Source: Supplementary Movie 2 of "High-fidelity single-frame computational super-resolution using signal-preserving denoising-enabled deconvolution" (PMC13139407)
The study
The authors develop 3Snet-CLID, which denoises a single fluorescence image with a trained neural network and then applies Richardson–Lucy deconvolution. They test it on known standards and on fixed and live cells.

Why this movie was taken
It is a two-colour, live-cell application of the method during immune synapse formation. A live Jurkat T cell, electroporated to express both markers, sits on a coverslip; for Jurkat imaging, coverslips were coated with anti-CD3 antibody and imaging began within 10 min of loading the cells. Green is F-actin (F-tractin-StayGold); magenta is EB1-mScarlet-I, which marks microtubule plus-ends. Both panels show the same cell at the same time: left, the wide-field image ("Wide-Field"); right, the processed image ("CLID"). The printed clock runs from 0 to 99 s over 100 frames, about 1 s apart; how time zero relates to first contact with the coverslip is not stated. Scale bar 5 µm.

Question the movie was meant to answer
How are F-actin and microtubule plus-ends arranged in the cell, where and how do they move over time, and what can be seen in the processed images compared with the wide-field ones?

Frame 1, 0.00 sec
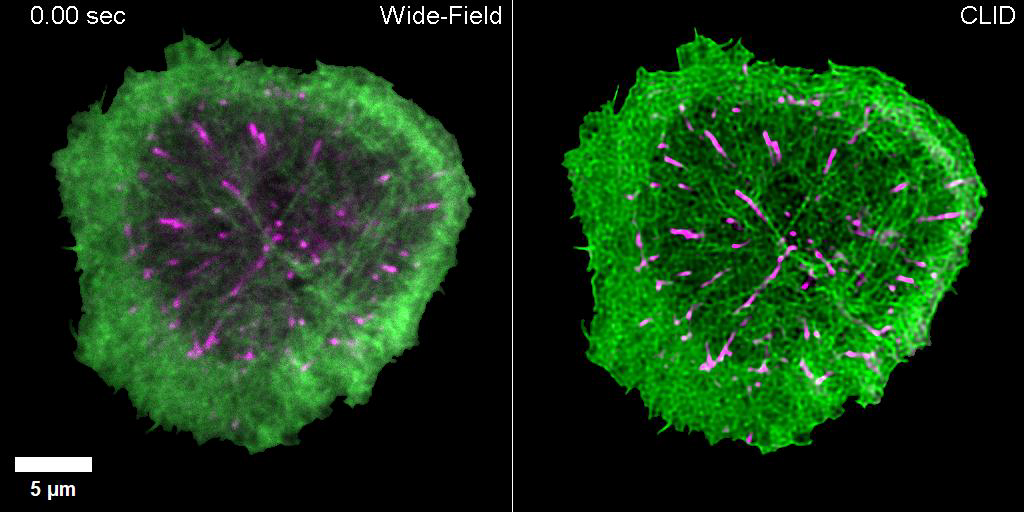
A Jurkat T cell that meets anti-CD3 treats the coverslip as an antigen-presenting cell. From other work, T-cell receptor signalling drives Arp2/3-dependent actin assembly at the rim, which spreads the cell and then flows inward, while the centrosome moves toward the contact and directs vesicle delivery there. EB1 binds the growing tips of microtubules, so each comet reports a polymerising end, not the whole microtubule; F-tractin reports F-actin. The movie asks where those tips grow relative to the actin network.

This cell is already well spread, about 27 µm across, so contact clearly precedes time zero. F-actin is dense in a broad peripheral band with small spiky protrusions and sparser in the centre, the layout of a mature synapse. EB1 comets point outward from a region near the middle, probably a centrosome already close to the contact. Many comets lie in the actin-poor centre or at the band's inner border; a few reach the edge on the side where the band is narrowest. Faint F-tractin fibres cross at one edge of this hub, perhaps centrosome-associated actin. The processed image resolves the wide-field haze into a fine actin meshwork, though deconvolution can sharpen noise into mesh, so its smallest gaps need caution. Growth and flow cannot be judged yet.

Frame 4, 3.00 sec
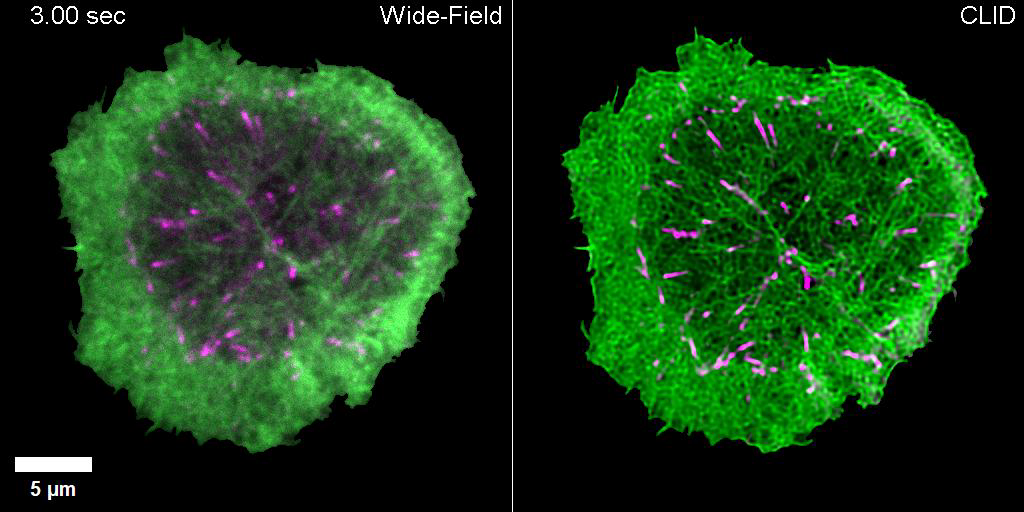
Microtubules are growing outward from the central hub. Many EB1 comets advance along nearly radial paths: one northwest of the hub moves about 1.1 µm in 3 s, and another nearer the upper border about 1 µm. That is roughly 0.3–0.4 µm/s, within the range reported for growing tips in other mammalian cells, and it strengthens the reading of the hub as the centrosome.

Growth does not persist everywhere. The comet nearest the thin-banded edge hardly advances, then fades, probably because that tip paused or began to shrink; leaving focus is an alternative. Several tips lie at the actin band's inner border, some along it rather than across it, so dense actin may be deflecting them. A signal beside the hub brightens with little sideways travel, perhaps a new microtubule or a tip entering focus.

The F-actin band, spikes and central fibres hold their layout, so no spreading or inward flow is evident yet. In the processed image, individual comets separate more clearly from the haze.

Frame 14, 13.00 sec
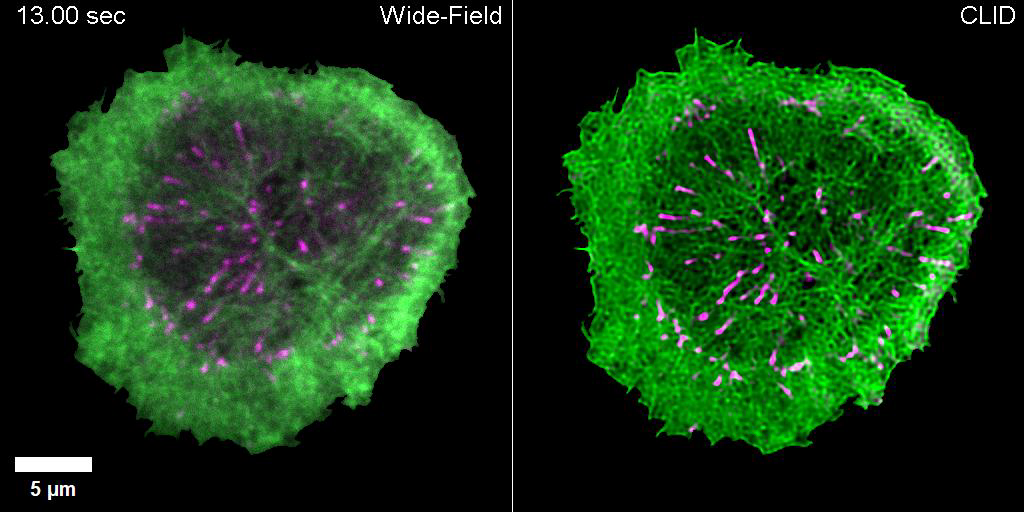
The centrosomal hub is sending out successive sets of microtubules, supplying new tips as older ones fade near the actin band. From about 6 s, a cluster of EB1 comets appears just below the hub, then fans outward to the lower left. Two of its first tips each advance about 1.6 µm in 7 s, only about 0.2 µm/s, while a tip that joins beside them at 9–10 s moves faster, near 0.5 µm/s. The fan therefore widens partly because new tips join it, not because one set races ahead. Another tip lengthens its path toward the upper border. The cluster probably reflects several microtubules nucleated or regrowing close together in time, although tips descending into focus could look alike.

The actin band slows or reroutes tips without excluding them: many still collect at its inner border, but some comets lie within it along the lower side and thin-banded side. This softens the earlier idea of deflection.

The straight F-tractin fibre northwest of the hub becomes less distinct, perhaps by remodelling or focus change. The cell outline and its spikes hold, so spreading has probably largely finished. Inward actin flow, if present, is too slow to see over this interval.

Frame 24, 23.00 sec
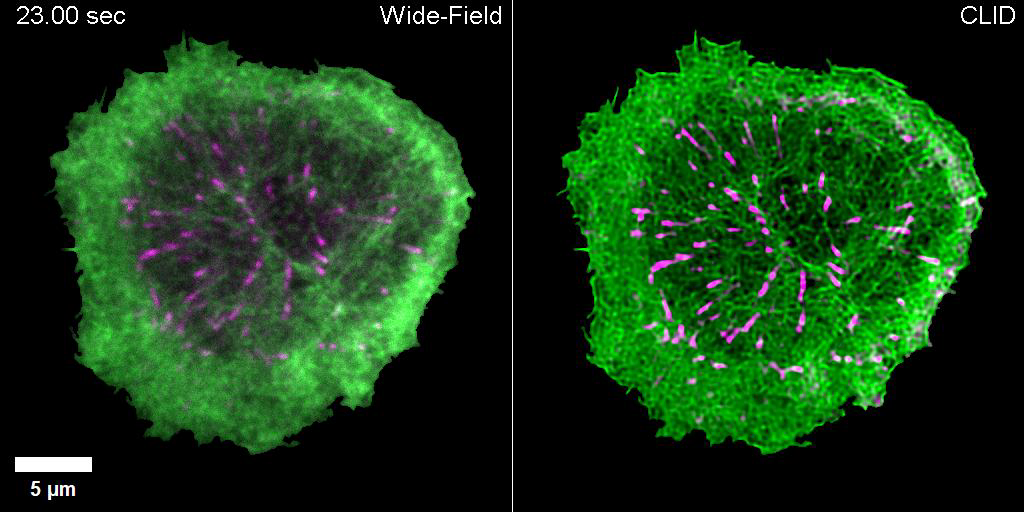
The centrosomal microtubule array keeps renewing its tips in several directions, so growth is asynchronous rather than one directed burst. Two neighbouring EB1 comets northwest of the hub advance almost in parallel toward the upper border, covering about 2 µm from 15 to 23 s. That is roughly 0.3 µm/s, between the slow and fast tips of the lower-left fan. The fan reaches the actin band, where short comets now collect, while fresh comets extend downward from just below the hub and appear on its other side.

The band still seems to redirect tips rather than block them. Some EB1 signals line up along the upper band, suggesting growth parallel to the rim, while others lie within actin near the thin-banded edge. Local actin density or orientation probably sets the outcome, though collection alone cannot separate stalling from repeated arrival.

F-actin layout and outline hold. The northwest F-tractin fibre remains detectable, so its earlier weakening was more likely focus or noise than disassembly.

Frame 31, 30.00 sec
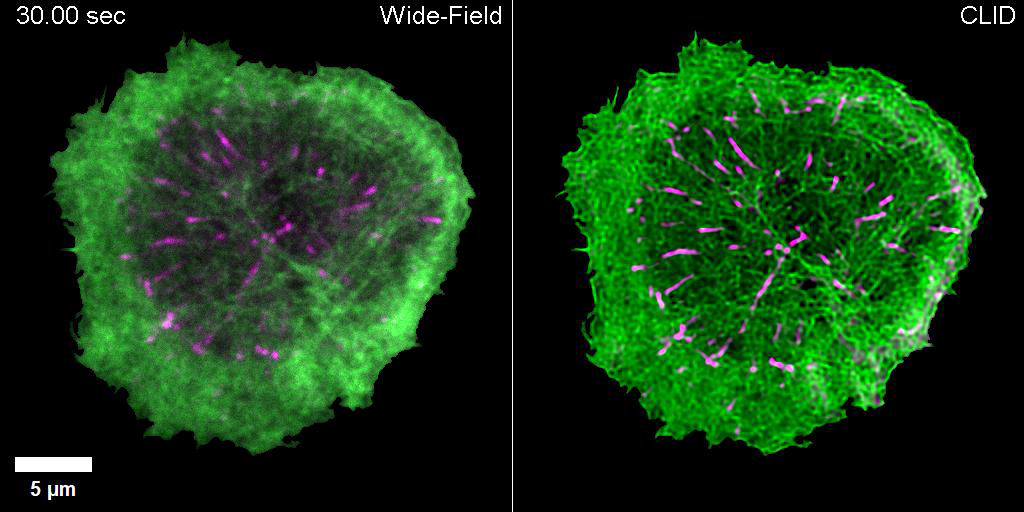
The centrosomal hub is starting another round of microtubule growth while older tips stall near the actin band. From about 26 s, EB1 spots gather at and just beside the hub and form a short bright row by 30 s. This is probably new nucleation or regrowth, though tips moving into focus could contribute.

Growth speed varies between microtubules. A comet northwest of the hub covers about 1.8 µm from 24 to 30 s (0.3 µm/s), whereas a pair heading toward the thin-banded side advances at only about 0.15–0.2 µm/s. One tip below the hub barely moves from 24 to 28 s and then fades, as expected if growth pauses before EB1 is lost. At the lower-left inner border, a bright EB1 cluster stays put from 28 to 30 s, which favours stalling there over continuous passage. Yet one radial comet lies within the thin band, so actin is still not an absolute barrier.

The F-tractin strand running from the hub toward the lower right becomes clearer; remodelling and focus are both possible. The outline holds.

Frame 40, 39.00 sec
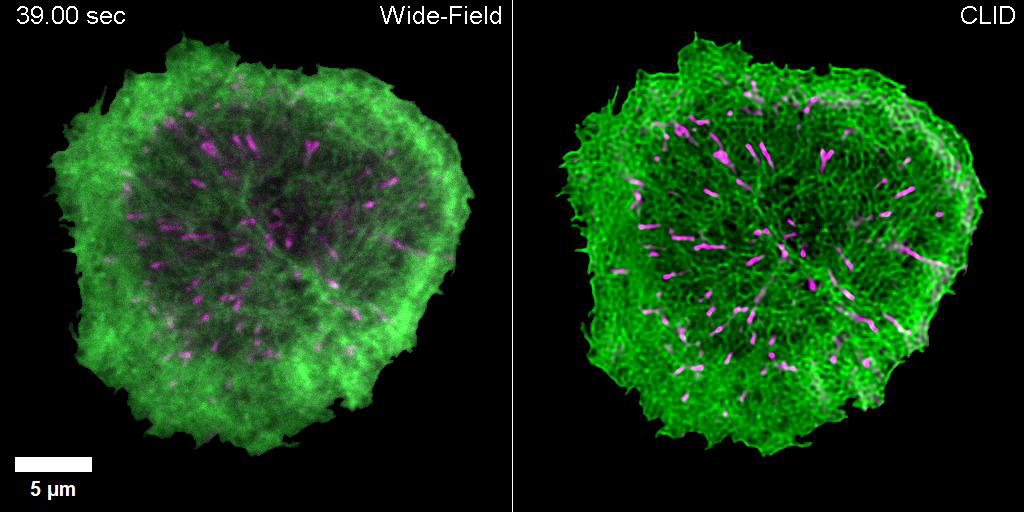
The centrosomal array keeps turning over: tips that stalled at the actin band lose EB1 while the hub sends out replacements. The bright lower-left cluster lingers until about 33 s, then breaks into dim spots, as expected if those ends paused and began to shrink. Meanwhile the short row at the hub gives way to several separate tips beside and below it, favouring continued nucleation or regrowth.

Free tips still grow at different rates. One left of the hub covers about 2.4 µm from 34 to 39 s (nearly 0.5 µm/s), while one heading up advances at about 0.2 µm/s.

Toward the thin-banded side, EB1 signal forms a radial streak that crosses into the actin band, so a tip, or several along one track, can penetrate it. Others lie along the lower-right F-tractin strand by 38–39 s. That may mean actin guides them, but shared radial geometry could also explain the overlap.

The cell margin stays put while the F-actin texture in the outer few micrometres creeps inward at only a few tenths of a micrometre per minute. Assembly at the rim is therefore probably balanced by slow inward flow, far slower than the roughly 5 µm/min averaged in Jurkat cells on mobile anti-CD3 bilayers [PMC2912367].

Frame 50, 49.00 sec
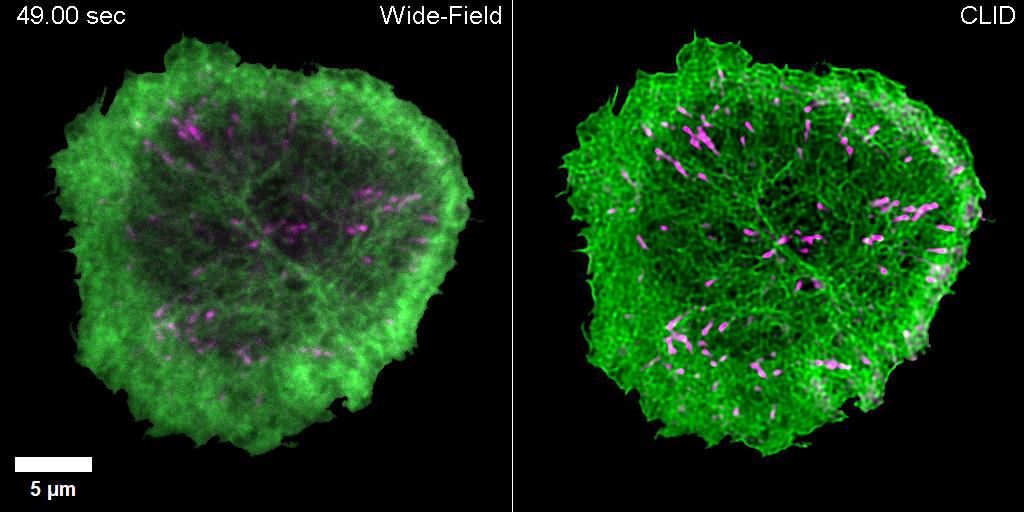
The microtubule array is becoming patchier, with growth now concentrated in a few sectors. Radial EB1 comets left of and below the hub mostly fade by about 46 s, while tips gather northwest, at the lower-left inner border and toward the thin-banded side. The total number of tips hardly changes once the roughly one-third dimming of EB1 since the start is allowed for, so growth is redistributed rather than lost overall. Reduced rescue or nucleation in the emptied sectors could explain this, but a small focus shift could also hide tips.

On the thin-banded side, one tip covers about 1.5 µm from 42 to 47 s (0.3 µm/s) and several others follow by 49 s, some reaching the actin band. The northwest group keeps growing too: its tips advance about 1–1.6 µm from 44 to 49 s (0.2–0.3 µm/s), and those that lead fade as they near the inner border. The lower-left cluster re-forms where the earlier one dispersed, suggesting a persistent local obstacle. Spots remain beside the hub, so it is probably still supplying new ends.

The central F-tractin fibres sharpen into a forked strand crossing the hub region. This could be actin bundling, or the same focus shift. The outline barely changes.

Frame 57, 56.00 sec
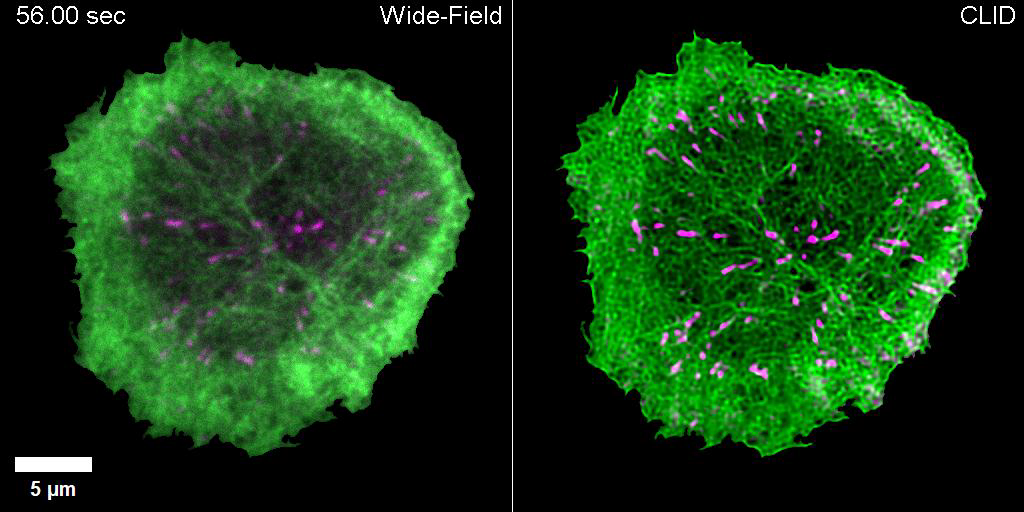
The centrosome is sending out a near-synchronous volley of new microtubules. The row of EB1 spots at the hub opens by 52 s into a loose cluster and by 55 s into a ring of roughly eight or more spots about 3 µm wide; at 56 s a bright spot sits inside it. Outward movement on several sides favours clustered nucleation or regrowth over a focus shift alone. The ring lies in an actin-poor pocket. A second, smaller group of spots sits at the F-tractin strand about 2 µm away, from which tips run leftward. The hub may therefore have two foci, such as two poles of the microtubule-organizing centre, although tips from one focus could simply come into view at the strand.

The emptied left sector refills, so its loss of growth was temporary. One tip there covers 2–3 µm from 49 to 56 s (about 0.4 µm/s), and others reach the inner actin border. Meanwhile the northwest group disperses, and EB1 signal at the thin-banded border barely advances, fitting stalling or repeated arrival.

A tip coincides with the end of the upper F-tractin fork arm at 55–56 s, suggestive of guidance but not proof. The fork and outline persist.

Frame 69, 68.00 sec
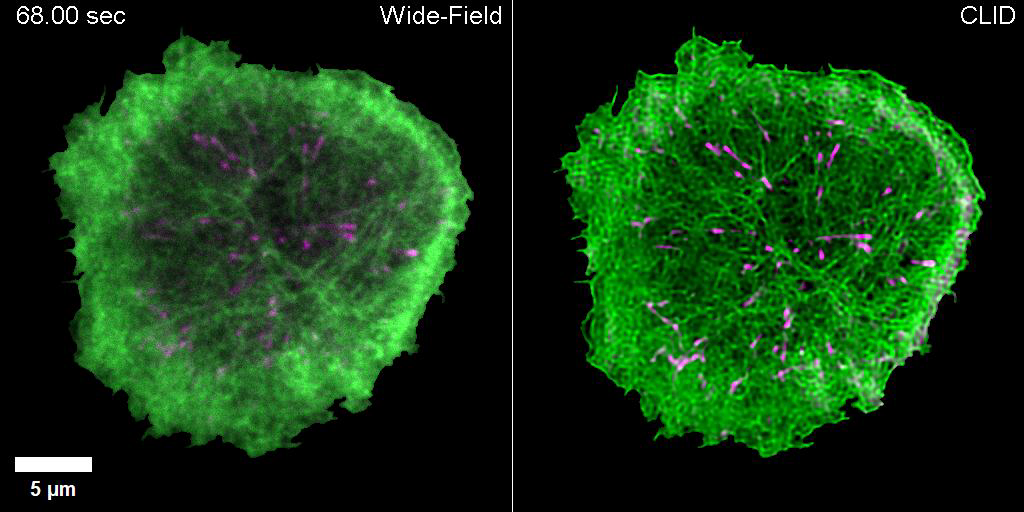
The centrosomal volley spreads into a radial microtubule array, and the hub then quietens. The ring at the hub opens in several directions: an upward EB1 comet covers about 2.7 µm from 60 to 68 s, and one below the hub about 2.6 µm from 58 to 66 s (both roughly 0.3 µm/s). The group heading toward the thin-banded side advances at only about 0.2 µm/s, although it is still in the actin-poor centre, so dense actin cannot be the only thing that sets growth speed. By 68 s few spots remain at the hub, and EB1 to its left has dimmed.

Between 60 and 66 s, several radial comets lie side by side inside the thin band, some near the margin: the clearest evidence yet that tips penetrate it. Most have dimmed by 68 s, probably because growth paused or ended. The lower-left border still collects tips.

A comet near the upper F-tractin fork arm moves away up and to the left, weakening the guidance idea. The actin-poor pocket looks more fibrous, through remodelling or focus; the outline holds.

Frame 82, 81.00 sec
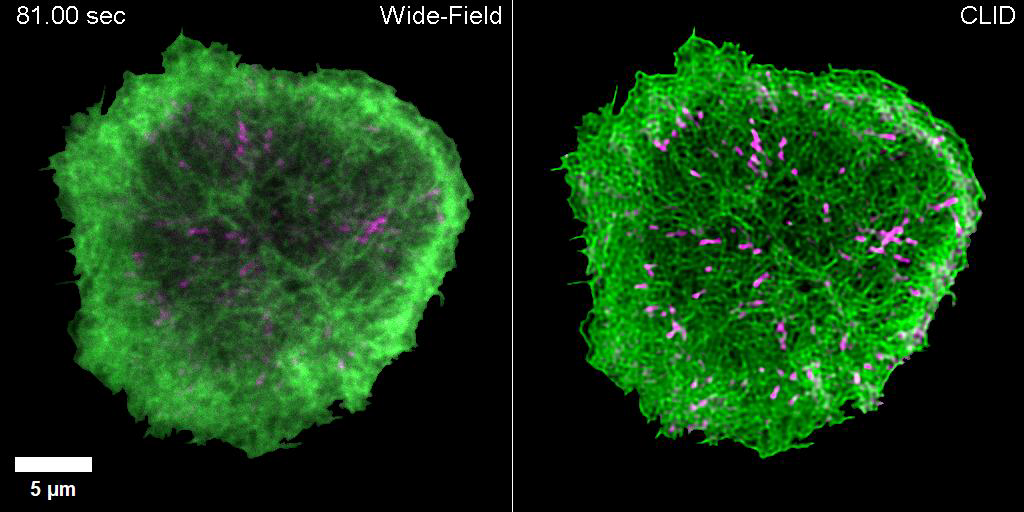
The hub partly recovers from its lull and the microtubule array regrows, mostly toward the upper border and the thin-banded side. From 74 to 81 s, a tip in the group above the actin-poor pocket advances about 2 µm (0.3 µm/s), and its neighbours pack together nearby. Toward the thin-banded side, EB1 gathers from 77 s into overlapping streaks that persist to 81 s inside the band's inner border. Tips are probably reusing similar tracks or slowing there, but crowding prevents reliable tracking.

One tip leaves the hub at about 0.25 µm/s, meets the lower-right F-tractin strand by 74 s, then disappears. It approaches the strand crosswise, so actin does not guide every tip, though whether it stopped or lost focus is unclear.

Pale EB1 specks along the thin band fluctuate between processed frames without clear wide-field comets, so I would count only the distinct comets as evidence of penetration. The upper F-tractin fork becomes less distinct while the lower strand and outline persist. The outer actin band still creeps inward at about 0.2 µm/min, leaving its layout almost unchanged on this timescale.

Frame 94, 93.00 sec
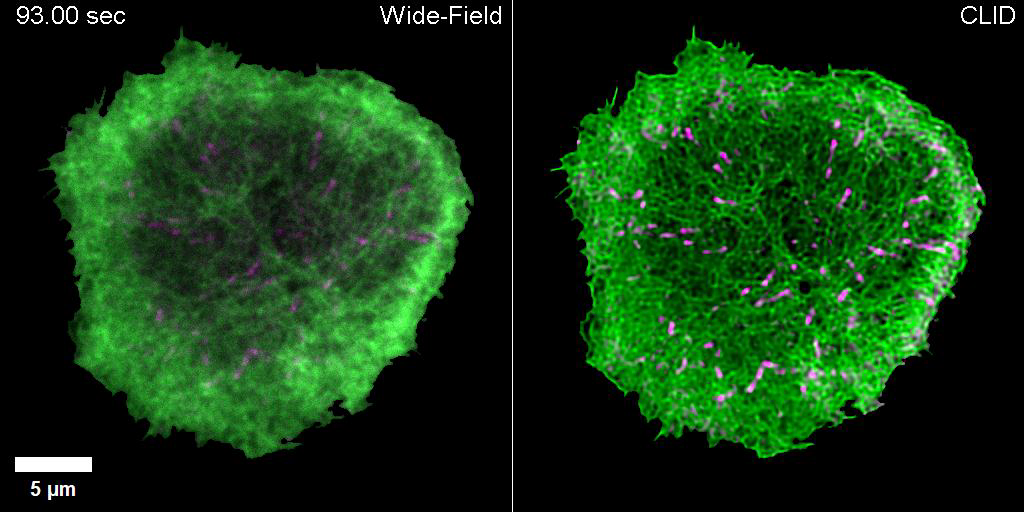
The centrosomal array shifts its growth from the group above the pocket to several other sectors, while the hub itself is nearly quiet, with only one to three EB1 spots from about 84 s. Most growth now comes from microtubules that left the hub earlier. The packed streaks toward the thin-banded side separate, and by 91–93 s radial EB1 signal reaches into that actin band in the wide-field image too, so this crossing is not a processing artefact.

An upward tip right of the pocket covers about 2 µm from 87 to 93 s (0.3–0.4 µm/s). Below the hub, what looks like one tip advances about 3 µm in 12 s (0.25 µm/s) into denser actin. It does not stop there, so dense actin may slow microtubules without halting them. New tips also appear beside the lower strand, so some supply or regrowth continues near the centre.

The upper F-tractin fork arm sharpens again around the pocket, so its earlier fading was probably focus or noise. A small actin-free hole beside the lower strand shifts by only about 0.1 µm, arguing against fast central actin flow, unless an anchored organelle holds it open. The slow inward creep is thus a feature of the outer band rather than the centre.

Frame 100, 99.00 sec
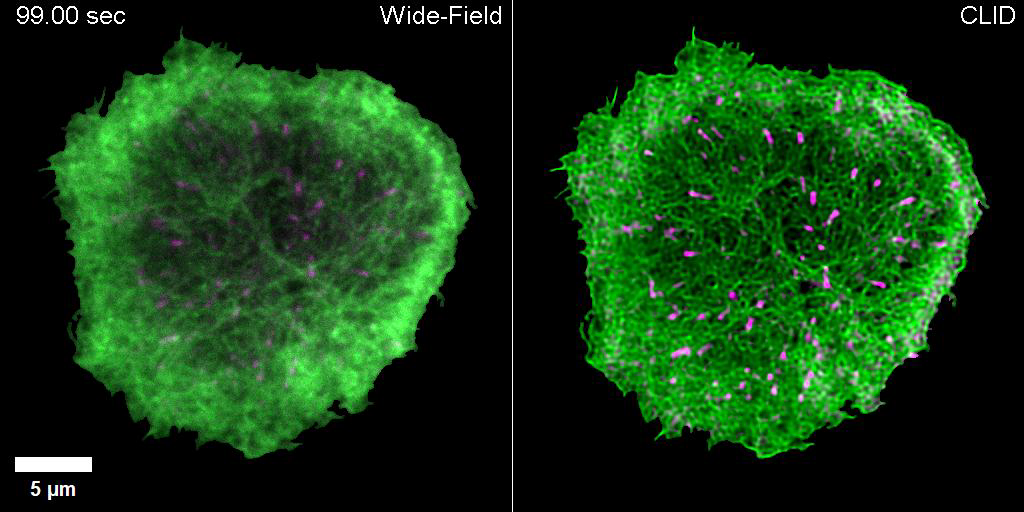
The centrosomal hub is sending out another volley of microtubules as the movie ends. Few EB1 spots mark the hub at 93 s, but from 94 to 97 s several appear in the actin-poor pocket, and by 99 s they stretch into a file running up and down from it. Like the 52–55 s volley, this favours intermittent nucleation or regrowth, at no clear regular interval.

Established tips keep growing: one right of the pocket covers about 1.6 µm in 6 s, and a pair northwest moves in parallel at about 0.3 µm/s. EB1 left of the pocket stays nearly still until 98 s, then dims, and the bright streak crossing the thin band breaks up by 96 s, fitting pausing and loss of growth. A tip meets the lower F-tractin strand at 99 s; its fate is unseen.

The outline holds, and the small actin-free hole stays as clear as before and almost in place. Over 99 s, microtubule tips turn over rapidly within an actin layout that changes little: the outer band creeps inward by only a few tenths of a micrometre, while the centre shows no consistent flow.

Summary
This Jurkat cell is already spread on anti-CD3 at 0 s, about 27 µm across, with a dense peripheral F-actin band around an actin-poorer centre. Its outline hardly moves, and the outer band creeps inward at only about 0.2–0.5 µm/min, while the microtubule array turns over rapidly. EB1-marked tips grow outward from a central hub, probably the centrosome close to the contact, mostly at 0.15–0.3 µm/s and at most about 0.5 µm/s. Many gather or lose EB1 near the band's inner border, while others enter it. The hub supplies tips unevenly: a lower-left fan from 6 s, spots from 26 s, a ring opening at 52–55 s, and another group at 94–99 s, with lulls near 70 s and at 84–92 s. Growth thins left of and below the hub by 46–49 s while it increases toward the thin-banded side, and the left sector refills from about 56 s. Central F-tractin strands fork around an actin-poor pocket that contains most of the hub and change in clarity, through remodelling or focus. In other T cells, such an array helps direct vesicles to the contact; no cargo is labelled here.

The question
The movie answers most of this. Arrangement is clear: F-actin forms a peripheral band with a finer central network, and EB1 tips radiate between hub and band (0, 23, 49 s). Tip movement is clear for isolated comets (3, 13, 56 s) but ambiguous in crowded streaks (77–81 s). Some tips enter the thin band (60–66 s; 91–93 s, also in wide field). Actin in the outer 5 µm moves inward all round the cell, slowly compared with about 1.2–1.5 µm/min, by the same measure, in another Jurkat cell of this study and about 5 µm/min in Jurkat cells on mobile anti-CD3 bilayers [PMC2912367]; the centre shows no consistent flow. The processed images separate neighbouring comets and show strands and meshwork that are hazy in wide field. The finest mesh and the pale EB1 specks in the band (68, 99 s) lack clear wide-field counterparts and may be amplified noise, especially as wide-field EB1 contrast falls by about half over the movie, probably by bleaching.

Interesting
First, new tips leave the hub in volleys (26–30, 52–55, 94–99 s), and this survives allowance for the dimming. It could mean clustered nucleation or regrowth. Confidence is moderate to low, because only about one to eight spots mark the hub at a time, so chance or focus shifts could mimic it. Fast volumetric imaging of EB1 with a centrosome marker, before and after γ-tubulin inhibition, would test it.

Second, tips repeatedly collect at the lower-left inner border (23, 30, 49, 68 s), while others cross the thin band. Tips in the densest actin are only modestly slower (median about 0.18 against 0.23 µm/s), so local density or architecture may decide where tips stall more than how fast they grow. Confidence is moderate for the pattern and low for the cause. Acute Arp2/3 or formin inhibition, with tracking of crossing and pausing, would test it.

Third, tips on the two sides of the hub trace back to points just over 1 µm apart, and EB1 gathers both in the actin-poor pocket and at the strand beside it (50–57 s). The organizing centre may have two poles, with actin cleared around it; centrosomal F-actin nucleation is known to fall in activated lymphocytes [PMC4802043]. Tips from a single focus entering view at the strand, or a nearby organelle excluding actin, are alternatives. Confidence is low. Centrosome, Golgi and granule markers with volumetric imaging would distinguish these.

